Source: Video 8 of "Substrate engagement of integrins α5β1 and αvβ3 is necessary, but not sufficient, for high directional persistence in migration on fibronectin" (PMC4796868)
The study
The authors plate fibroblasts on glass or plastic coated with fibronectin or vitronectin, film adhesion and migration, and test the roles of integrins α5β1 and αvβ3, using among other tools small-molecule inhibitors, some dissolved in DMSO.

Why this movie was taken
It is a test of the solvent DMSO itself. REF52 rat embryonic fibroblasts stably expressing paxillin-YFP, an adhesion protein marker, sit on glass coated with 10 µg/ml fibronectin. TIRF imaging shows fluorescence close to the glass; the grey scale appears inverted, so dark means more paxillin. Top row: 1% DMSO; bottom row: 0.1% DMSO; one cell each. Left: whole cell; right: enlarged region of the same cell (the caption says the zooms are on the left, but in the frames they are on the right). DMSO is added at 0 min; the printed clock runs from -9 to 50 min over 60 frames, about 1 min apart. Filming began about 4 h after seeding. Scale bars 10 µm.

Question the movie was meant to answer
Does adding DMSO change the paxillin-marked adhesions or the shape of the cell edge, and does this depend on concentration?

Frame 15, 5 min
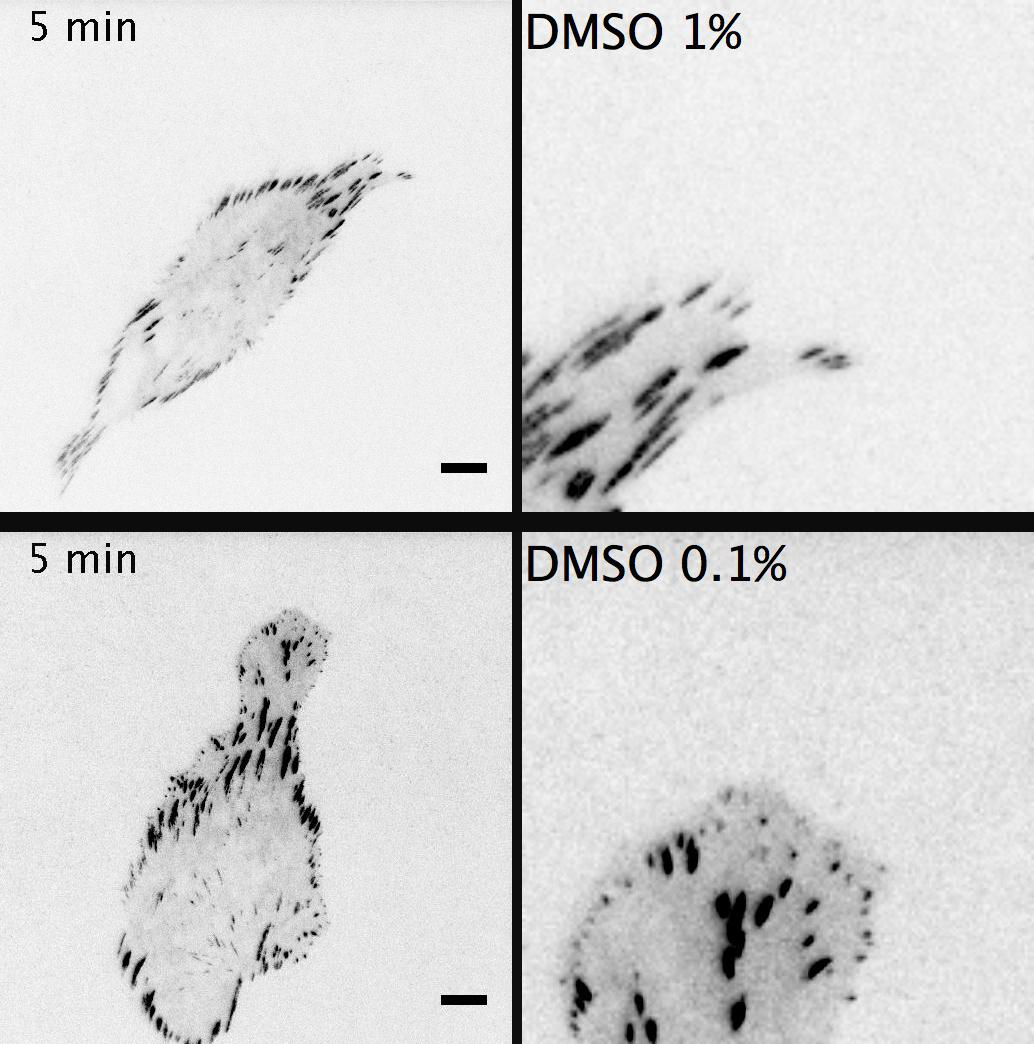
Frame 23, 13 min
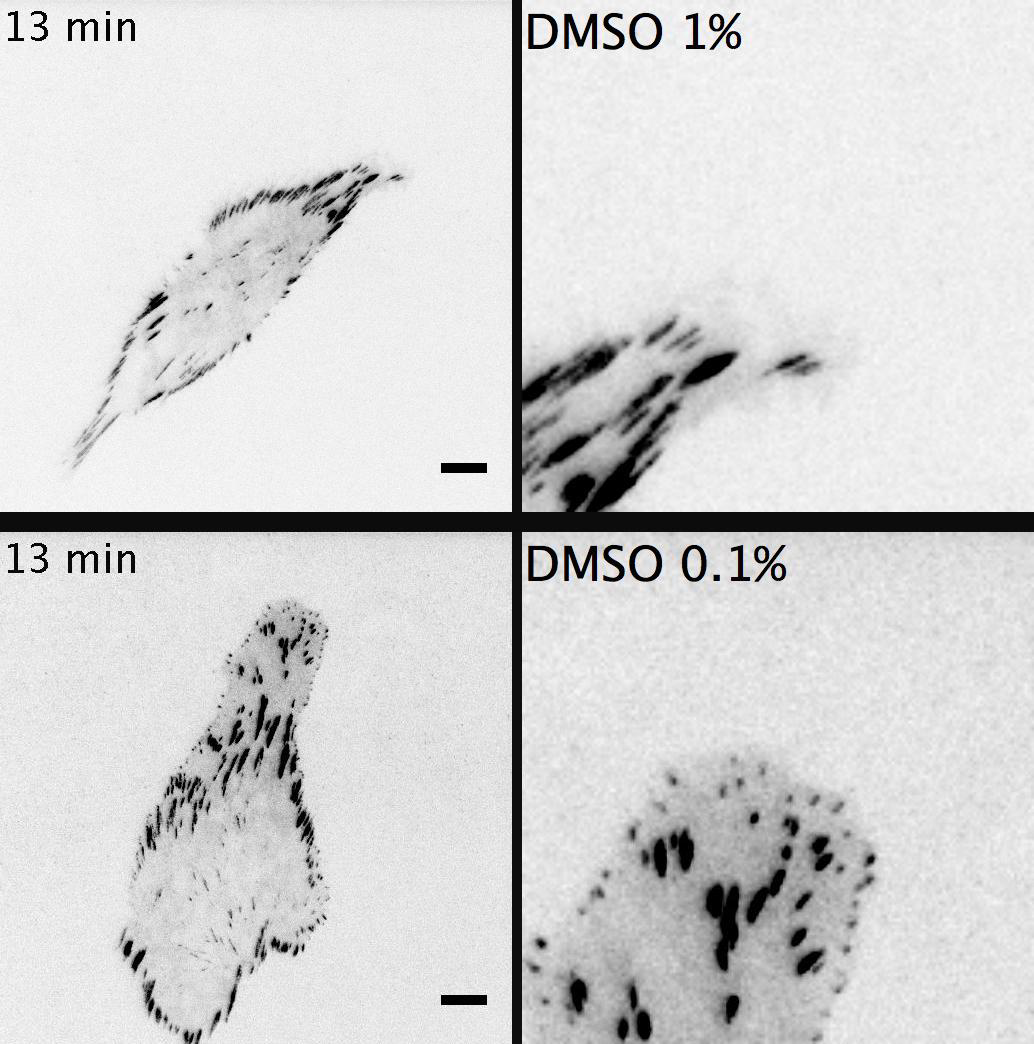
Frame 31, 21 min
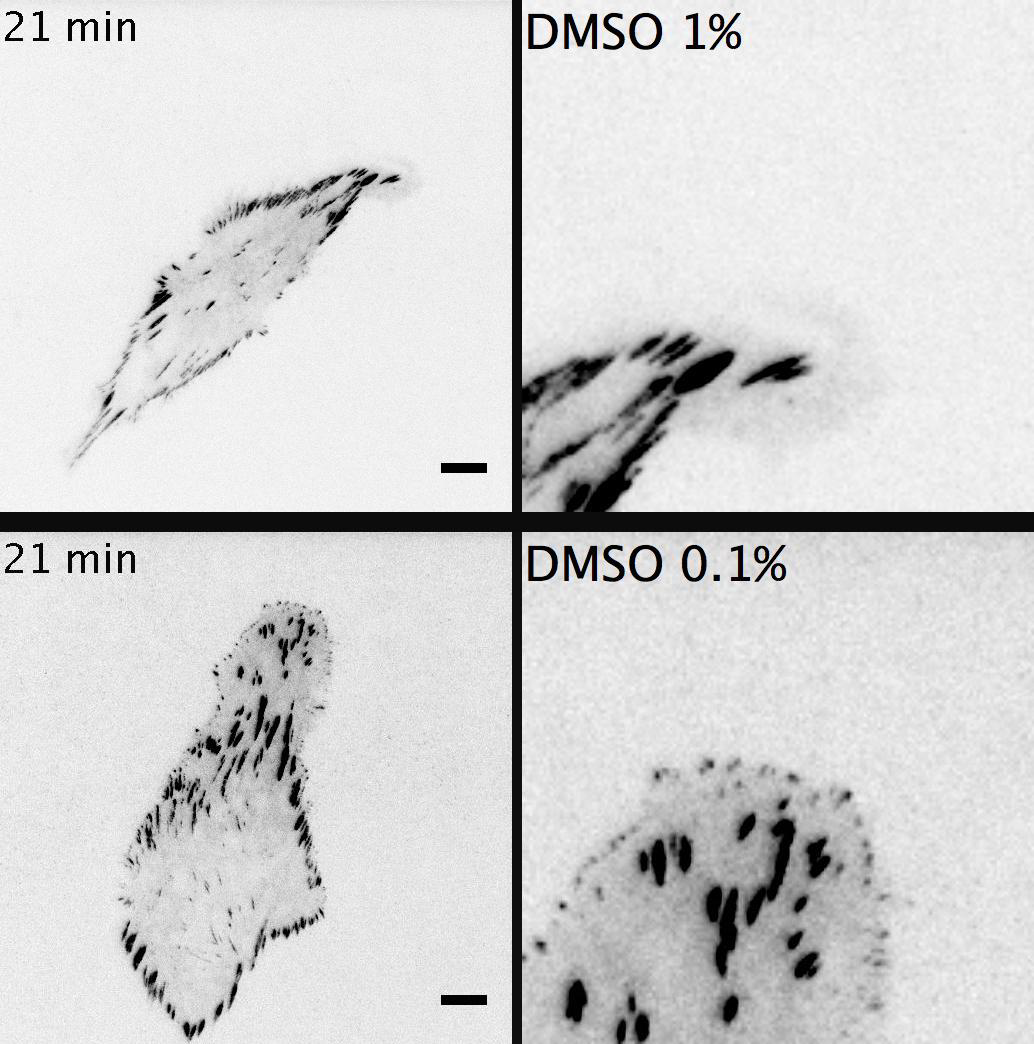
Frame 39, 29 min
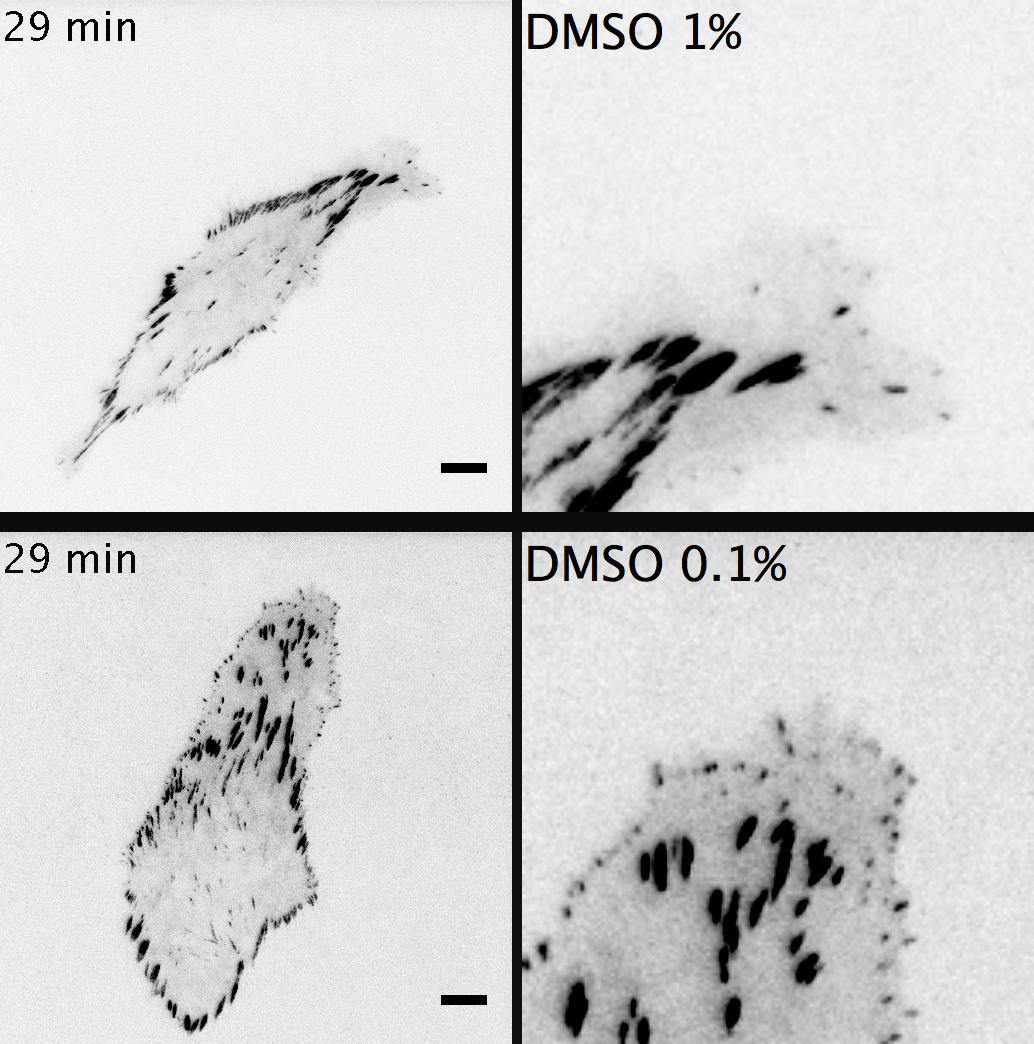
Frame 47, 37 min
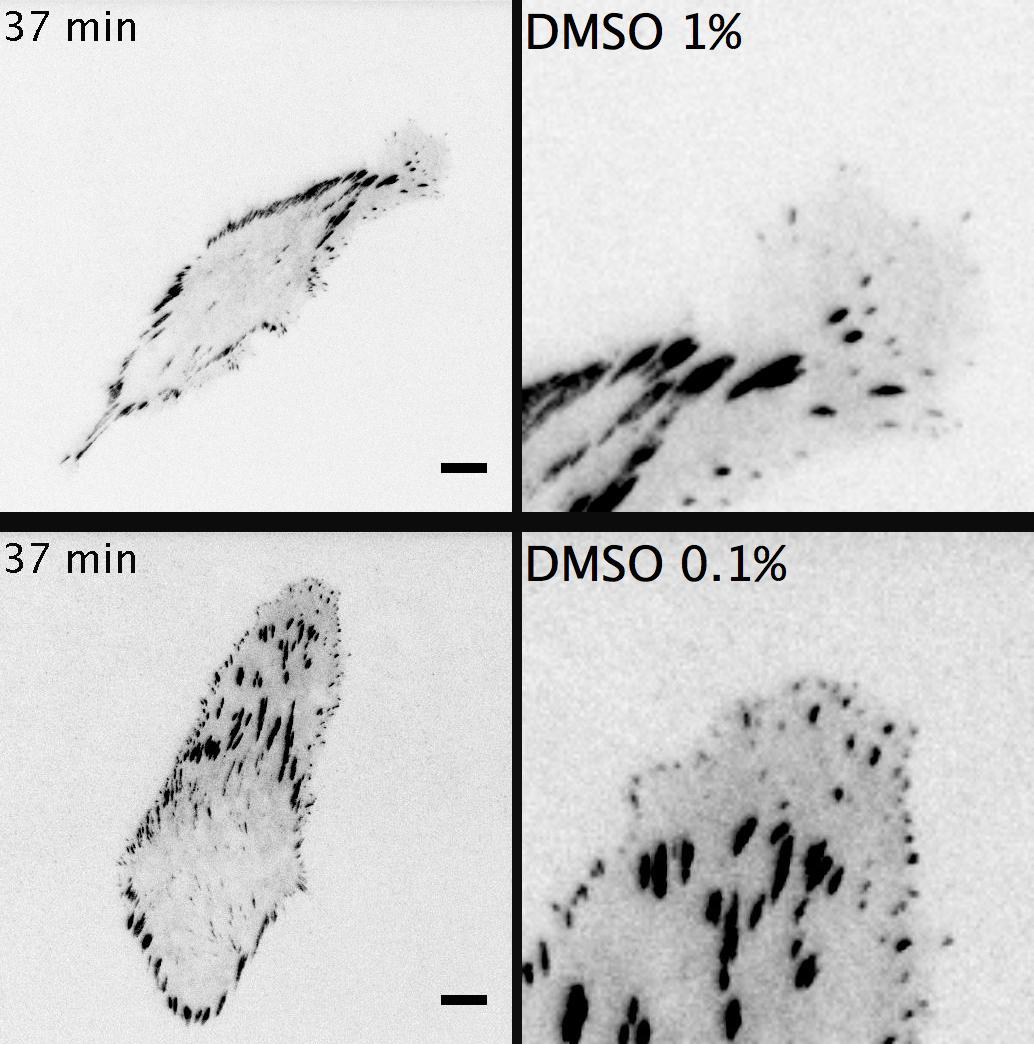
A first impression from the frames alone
Protrusion restarts well before paxillin adhesions do, giving a nearly dot-free front. Seen: before DMSO the fan margin carried many paxillin dots. After the collapse a smooth paxillin haze spreads past the tip adhesion from about 12-13 min and widens to 21 min almost without dots. Lasting dots begin at about 23 min, first sparse and scattered inside the sheet rather than lining its rim. Known: nascent adhesions normally form under an advancing lamellipodium within about a minute. Inference: adhesion nucleation recovers separately from edge advance. The sheet may touch the glass loosely, integrin or talin activation may lag, or actin flow may be too weak to engage the clutch. This would be a solvent-induced uncoupling of two steps that usually occur together.

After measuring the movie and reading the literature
Cell front regrows before its adhesion dots return
In one fibroblast given 1% DMSO, the withdrawn front first came back as a faint, unstable sheet with almost no adhesion dots and regained dots only partly from about 20 minutes on; the authors already state that the edge advances without new adhesions.

A migrating fibroblast on fibronectin usually lines its front with small new adhesions. In this movie a single cell in 1% DMSO loses that front within minutes and rebuilds it. The first reader saw a faint paxillin haze spread well before dots appeared and proposed that adhesion formation and protrusion had come apart.

The observation holds in the one cell available. No dots above threshold appear in 14 of 14 frames from 5 to 18 min, while the sheet grows to about 30 µm², where about eight would be expected. Long-lived dots are first born at 22-24 min. Moderate synthetic dots placed in the haze are recovered in 90-100% of trials, though the faintest are missed. Bleaching or whole-field defocus is unlikely, as cell-body haze rose while front haze halved. That dots avoid the rim is only partly right.

The interpretation is partly supported. From 6 to 19 min the front mostly flickers, gaining 87 and losing 64 µm²; only then does it advance steadily. Flicker alone is not enough, however. In sheet covered for 5-8 min, dot density was 48 per 100 µm²·min before DMSO, 0 at 12-19 min, 10-16 during steady advance and 23 at 38-50 min, while the 0.1% cell stayed at 35-69. So dots really do lag, and recover only in part. Why is untested. The dim, arc-shaped haze suggests a thin or loosely attached margin, but the movie has no distance, actin or integrin signal, and frames 1 min apart cannot follow the half-minute protrusion bouts reported for REF52 cells.

Several measurements count against a strong claim. Area loss began two minutes before the printed addition, an untreated cell also shows dot-poor edge, and there is no second 1% cell.

The paper already reports the core: 1% DMSO gave NA disassembly, retraction 'and subsequent edge advancement without NAs (Video 8)'. Figures 4, 5, S3 and S7 add no time course. Protrusion with few nascent adhesions is also known from Arp2/3 inhibition, and short-lived unattached protrusions from Nudel loss. What remains is the partial return of dots from about 20 min in one cell, a small addition; I score it low.

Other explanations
1. Nucleation itself impaired (integrin, talin or actin clutch) in a sheet in ordinary contact: about 20%. For: age-matched density 0-3 versus 48-49 per 100 µm²·min, and still 10-16 during steady advance; median coverage-to-dot time 5 min (n = 14) against 2 min before (n = 5; the early window censors long waits). Against: halved front haze suggests contact was not ordinary; no molecular channel.
2. Flicker alone, the sheet never staying long enough: about 10%. For: near-balanced gain and loss, and reported REF52 protrusion/retraction bouts of 38/28 s (PMC4167701) that 1-min frames cannot follow, so 'continuous' cover may hide brief withdrawals. Against: dots remain scarce in sheet of matched apparent age.
3. Dots present but too faint or brief: about 10%. For: poor recovery below amplitude 14. Against: 90-100% recovery at 20-30 and none seen in 14 frames.
4. Spontaneous retraction and recovery: about 5%. For: area loss from -2 min, n = 1. Against: loss peaks at 1 min and small edge dots fade on the flank too; population drop with DMSO in the paper.
5. Focus, bleaching or display artefact: under 5%.
Untested upstream idea: osmotic load of 1% DMSO, about 140 mOsm (established chemistry).

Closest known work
PMC4796868 (source, opened): same movie, states edge advance without NAs. What is left as new is only the time course in one cell: dot-poor sheet to about 20 min, then partial recovery.
PMC4072770 (passages read), nearest independent paper: Arp2/3 inhibition leaves protrusion and ruffling but cuts nascent adhesion assembly from 0.8 to about 0.1 per µm per s in U2OS GFP-paxillin cells; same separation, other agent, no DMSO.
PMC2684528 (passages read): Nudel-depleted, Rac1-active cells make protrusions that retract within minutes for lack of attachment; like the 6-19 min flicker.
PMC2535565 (passages read): REF52 YFP-paxillin; nascent adhesions need lamellipodial actin flow.
PMC4167701 (passages read): REF52 protrusion/retraction cycles about 38 s/28 s; filopodia adhesion maturation depends on contact time.
Two DMSO searches showed no other paper on DMSO and nascent adhesions.

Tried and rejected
My first reading, that flicker alone explains the lack of dots and that durable advance and dots recover together: narrowed after the age-matched test. Whole-field focus or bleaching as the cause of dim haze. Missed ordinary dots. Edge-threshold dependence. Strict claim that dots avoid the rim. Birth age in the 0.1% cell as a control: mixed with old-sheet births (medians 2-11 min), replaced by a check. Cross-correlation shift of the lower-left region: cell contraction rather than stage drift, as frame-to-frame shifts are under 1 px.

